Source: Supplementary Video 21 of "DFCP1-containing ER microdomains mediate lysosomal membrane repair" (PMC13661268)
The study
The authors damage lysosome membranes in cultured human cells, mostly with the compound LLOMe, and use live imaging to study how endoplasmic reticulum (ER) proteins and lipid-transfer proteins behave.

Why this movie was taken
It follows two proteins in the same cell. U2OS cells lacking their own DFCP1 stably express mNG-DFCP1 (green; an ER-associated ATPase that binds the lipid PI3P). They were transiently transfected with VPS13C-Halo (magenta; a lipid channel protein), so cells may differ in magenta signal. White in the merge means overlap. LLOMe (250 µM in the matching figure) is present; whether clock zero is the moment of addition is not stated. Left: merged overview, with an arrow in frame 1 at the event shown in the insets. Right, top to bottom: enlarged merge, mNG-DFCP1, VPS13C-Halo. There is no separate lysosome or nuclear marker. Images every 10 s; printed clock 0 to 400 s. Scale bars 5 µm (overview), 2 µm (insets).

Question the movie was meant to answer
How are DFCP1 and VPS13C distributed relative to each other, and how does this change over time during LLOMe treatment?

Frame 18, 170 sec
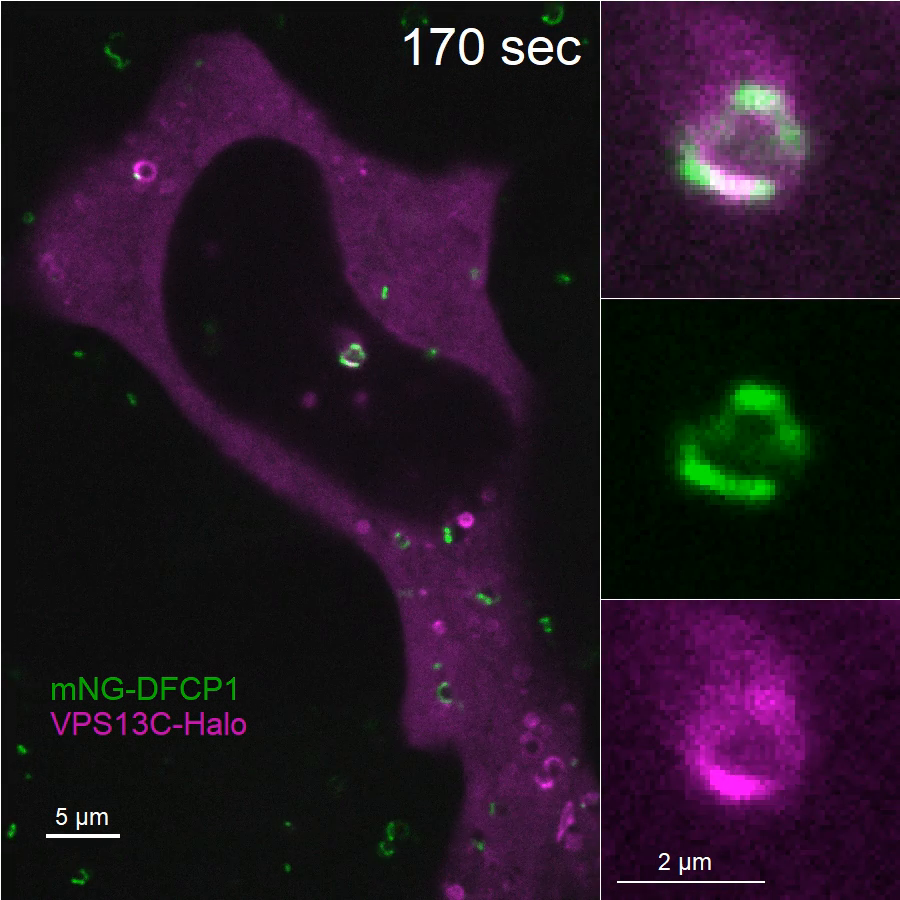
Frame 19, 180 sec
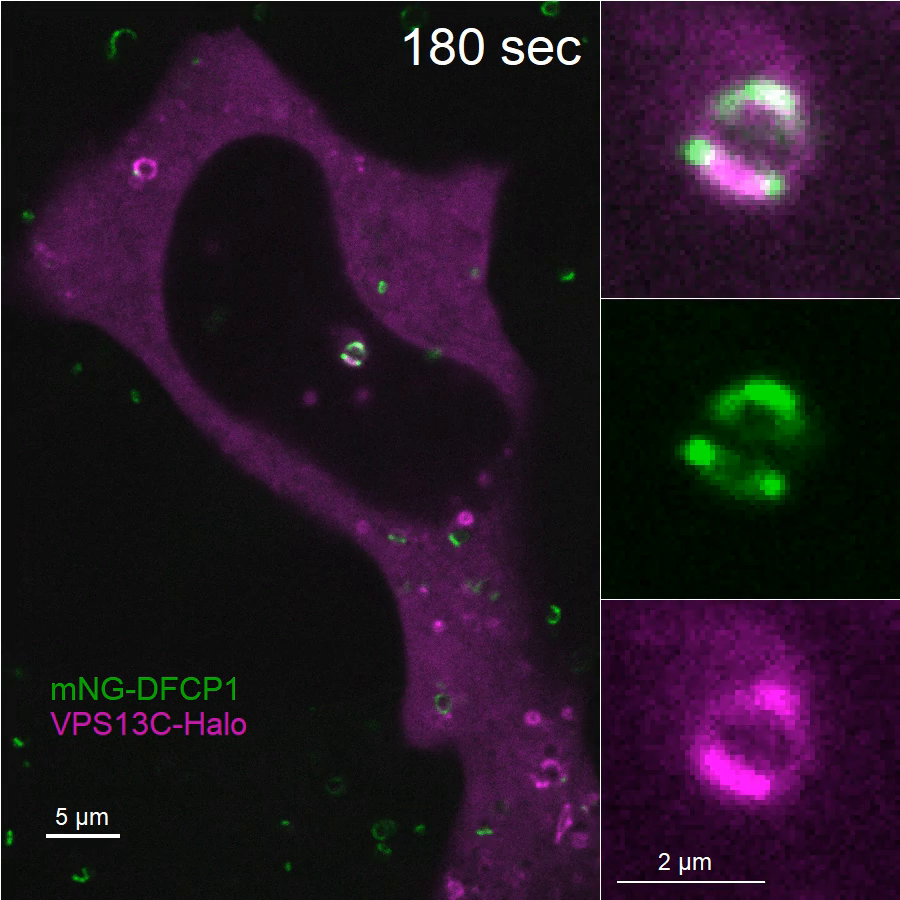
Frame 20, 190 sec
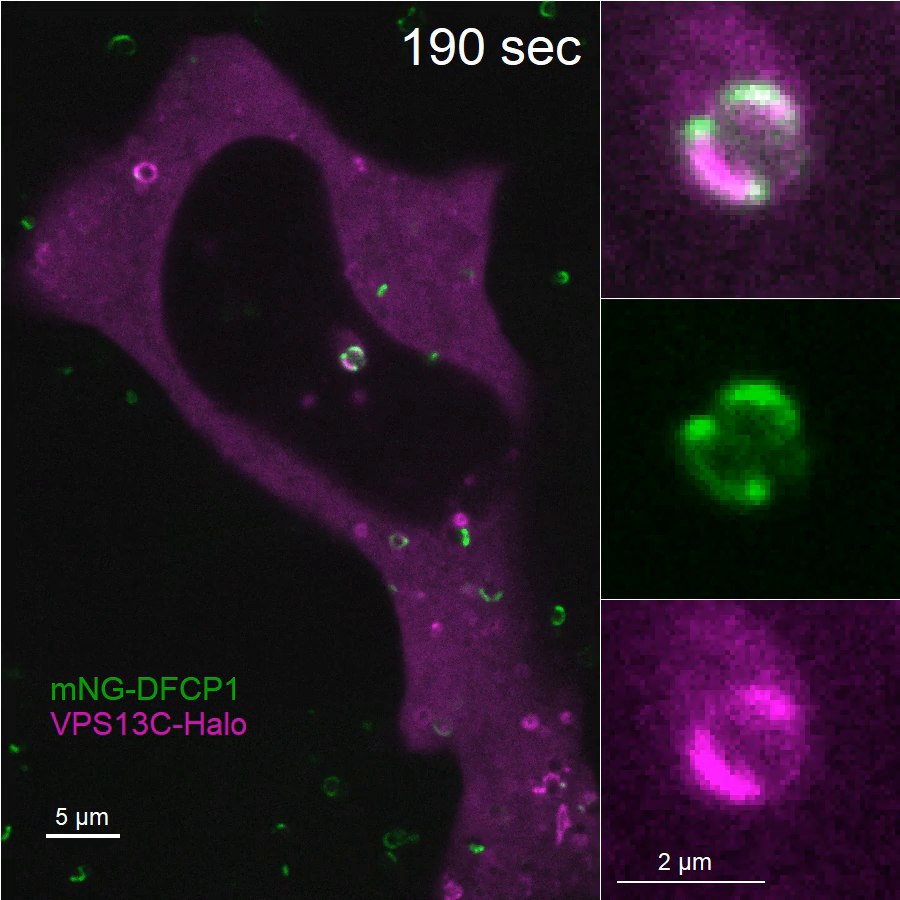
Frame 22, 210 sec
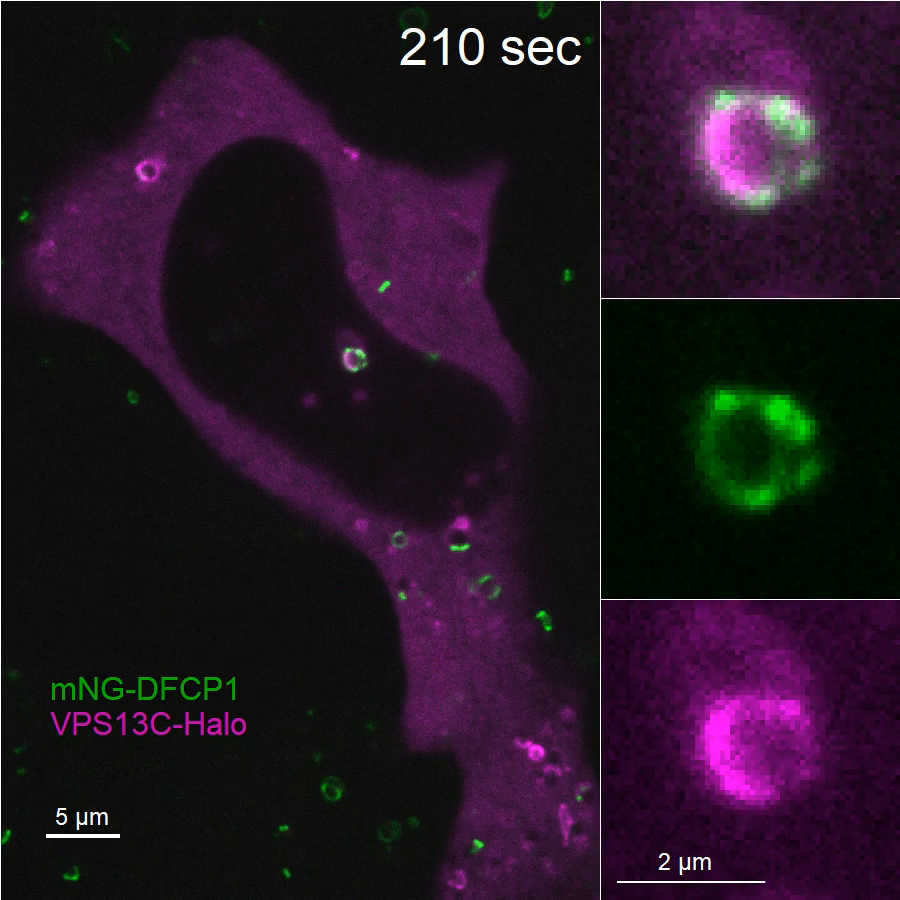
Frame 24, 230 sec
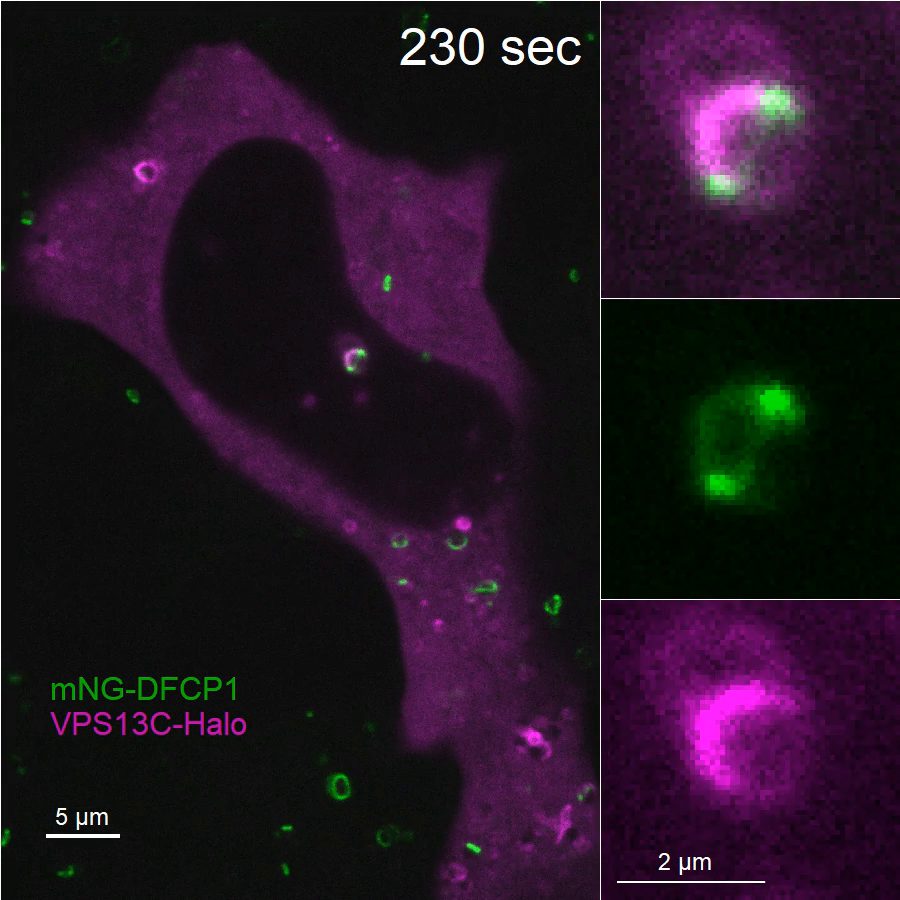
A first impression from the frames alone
DFCP1 sits at the ends of a growing VPS13C-rich domain and shrinks onto the last VPS13C-poor membrane. Seen: co-enrichment gives way at 180 s to two DFCP1 spots flanking a VPS13C bar. The flanked VPS13C stretch lengthens (210, 230, 270, 280 s), and DFCP1 ends as a short arc or bar in the VPS13C-poor gap (300-320 s) before nearly vanishing at 330 s. Inference: DFCP1 may form a closed boundary that starts as a small ring, sweeps over the vesicle and constricts on the far side, like an omegasome moving over a lysosome. This could mark a front where ER wraps or seals the organelle, with VPS13C as the dense contact left behind. The background does not predict an edge role for DFCP1. Alternatives are DFCP1 and VPS13C binding different lipid states, or a tilting fixed band.

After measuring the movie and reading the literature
DFCP1 moves to the edges of a VPS13C patch
On one damaged vesicle the ER protein DFCP1 first fills the same patch as the lipid channel VPS13C, then within about 20 seconds thins out from the middle of that patch and stays at its ends, and finally fades on the VPS13C-poor side; this was seen in one vesicle only.

The closed-boundary idea needs 3D imaging of both proteins with ER and lysosome markers, and the handover needs a count over more vesicles. Neither can be run on these files, and the figures showing this experiment could not be opened.

What is seen is a change of arrangement on one vesicle, 1 of 3 DFCP1-bearing structures followed. DFCP1-bearing ER patches form on damaged lysosomes, and the lipid channel VPS13C collects there. For the first 150 s here both proteins follow each other around the vesicle (r = 0.91). By 180 s DFCP1 has thinned out in the middle of the main patch and stays at its ends. From 180 to 280 s it follows the VPS13C edge (r = 0.58; best of 72 common rotations) rather than its level (0.06), and both flanking spots sit within 10 degrees of an edge in 8 of 11 frames. From 290 to 320 s it lies in the VPS13C-poor sector (r = -0.76), then almost vanishes. Channel shift and bleaching do not explain this.

The growing patch is less secure. The arc between hand-matched spots widens from 100 to 240 degrees, but the automatic arc was already 165 degrees before 180 s, shrank to 110, and then rose unevenly; the ring fraction above a fixed level rose only from 0.54 to 0.68. Patch fusion and turning of the vesicle contribute. Constriction at the far side is not supported: the spot separation hardly falls.

Parts of the picture occur elsewhere, never together. Lattice-SIM shows DFCP1 loops across a galectin-3-marked vesicle. One wild-type VPS13C cap, chosen by eye, widens from about 55 to 205 degrees over 11 min, though crescents also occur in the DFCP1-knockout half of that movie. Of the other two structures here, one remains co-enriched to the end and one carries DFCP1 with little VPS13C for most of the movie.

Cause and mechanism are untested. Different lipid states, or loss of DFCP1 as the contact matures, fit the edge pattern as well as a sweeping line; wrapping or sealing has no marker to support it.

The paper reports VPS13C accumulating into DFCP1 domains and both becoming diffuse. DFCP1 rings that grow and constrict are known from omegasomes. What is left as new is the interior loss with edge retention, in one vesicle. I found no print report of it, but unopened stills may show it. Counting it in the authors' existing two-colour recordings is the next step.

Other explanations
(a) Patches on a turning vesicle explain the apparent growth, about 35%. For: the domain rotates in the image, widths fall and rise, a neighbouring DFCP1 band alternates between bar, ring and two spots. Against: turning alone does not remove DFCP1 from the VPS13C bar or take angular correlation from 0.91 to -0.76. (b) Binding to different lipid states, or local DFCP1 loss as the contact matures, about 40%; compatible with the edge pattern, untested, no lipid probe. (c) Fusion of two patches: real at f22-24, does not explain two-ended DFCP1 at f19-21 or f27-29. (d) Channel shift or time offset, under 5%: spots lie at opposite ends and channels coincide earlier; DFCP1 peaks 0-10 display pixels (mostly about 1 native pixel) outside VPS13C, optical or real. (e) Bleaching, under 3%: a neighbour gains DFCP1 meanwhile. (f) Saturation can hide VPS13C detail but not create the green dip.

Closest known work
Nearest, opened: PMC13661268 (source): same proteins, co-accumulation then diffusion. Left as new: in 1 vesicle, loss of DFCP1 from the patch interior with retention at its ends. Opened by keyword: PMC10329651 (DFCP1 ring omegasomes whose last constriction needs the ATPase; phagophores, not lysosomes, no VPS13C in the passages read); PMC9562894 (omegasome grows to about 1 um, then shrinks); PMC12081312 (VPS13C tethers ER to damaged lysosomes; no match for DFCP1, patch, crescent, segregat); PMC13328759 (VPS13C in lysosome repair; no passage on DFCP1 returned). Listing only: PMC10761139, PMC9881219, PMC6511744 (Atg2, a lipid-transfer protein, at the isolation-membrane edge: the reverse arrangement).

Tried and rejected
Upper-left vesicle as a repeat: stays co-enriched to f41, with a green tip at one end in f39-41. Lower structure: DFCP1 with little VPS13C for most of the movie. Other structures carry one protein without much of the other. Crescent-like bright VPS13C also appears in the DFCP1-KO half of MOESM23 (third sheet, f110-118), which speaks against reading every VPS13C crescent as DFCP1-bounded. Early crops missed their targets and were redone. Overview intensities in a check came from a poorly placed box and are not used. One bad WT fit (f158) was left in the correlation.

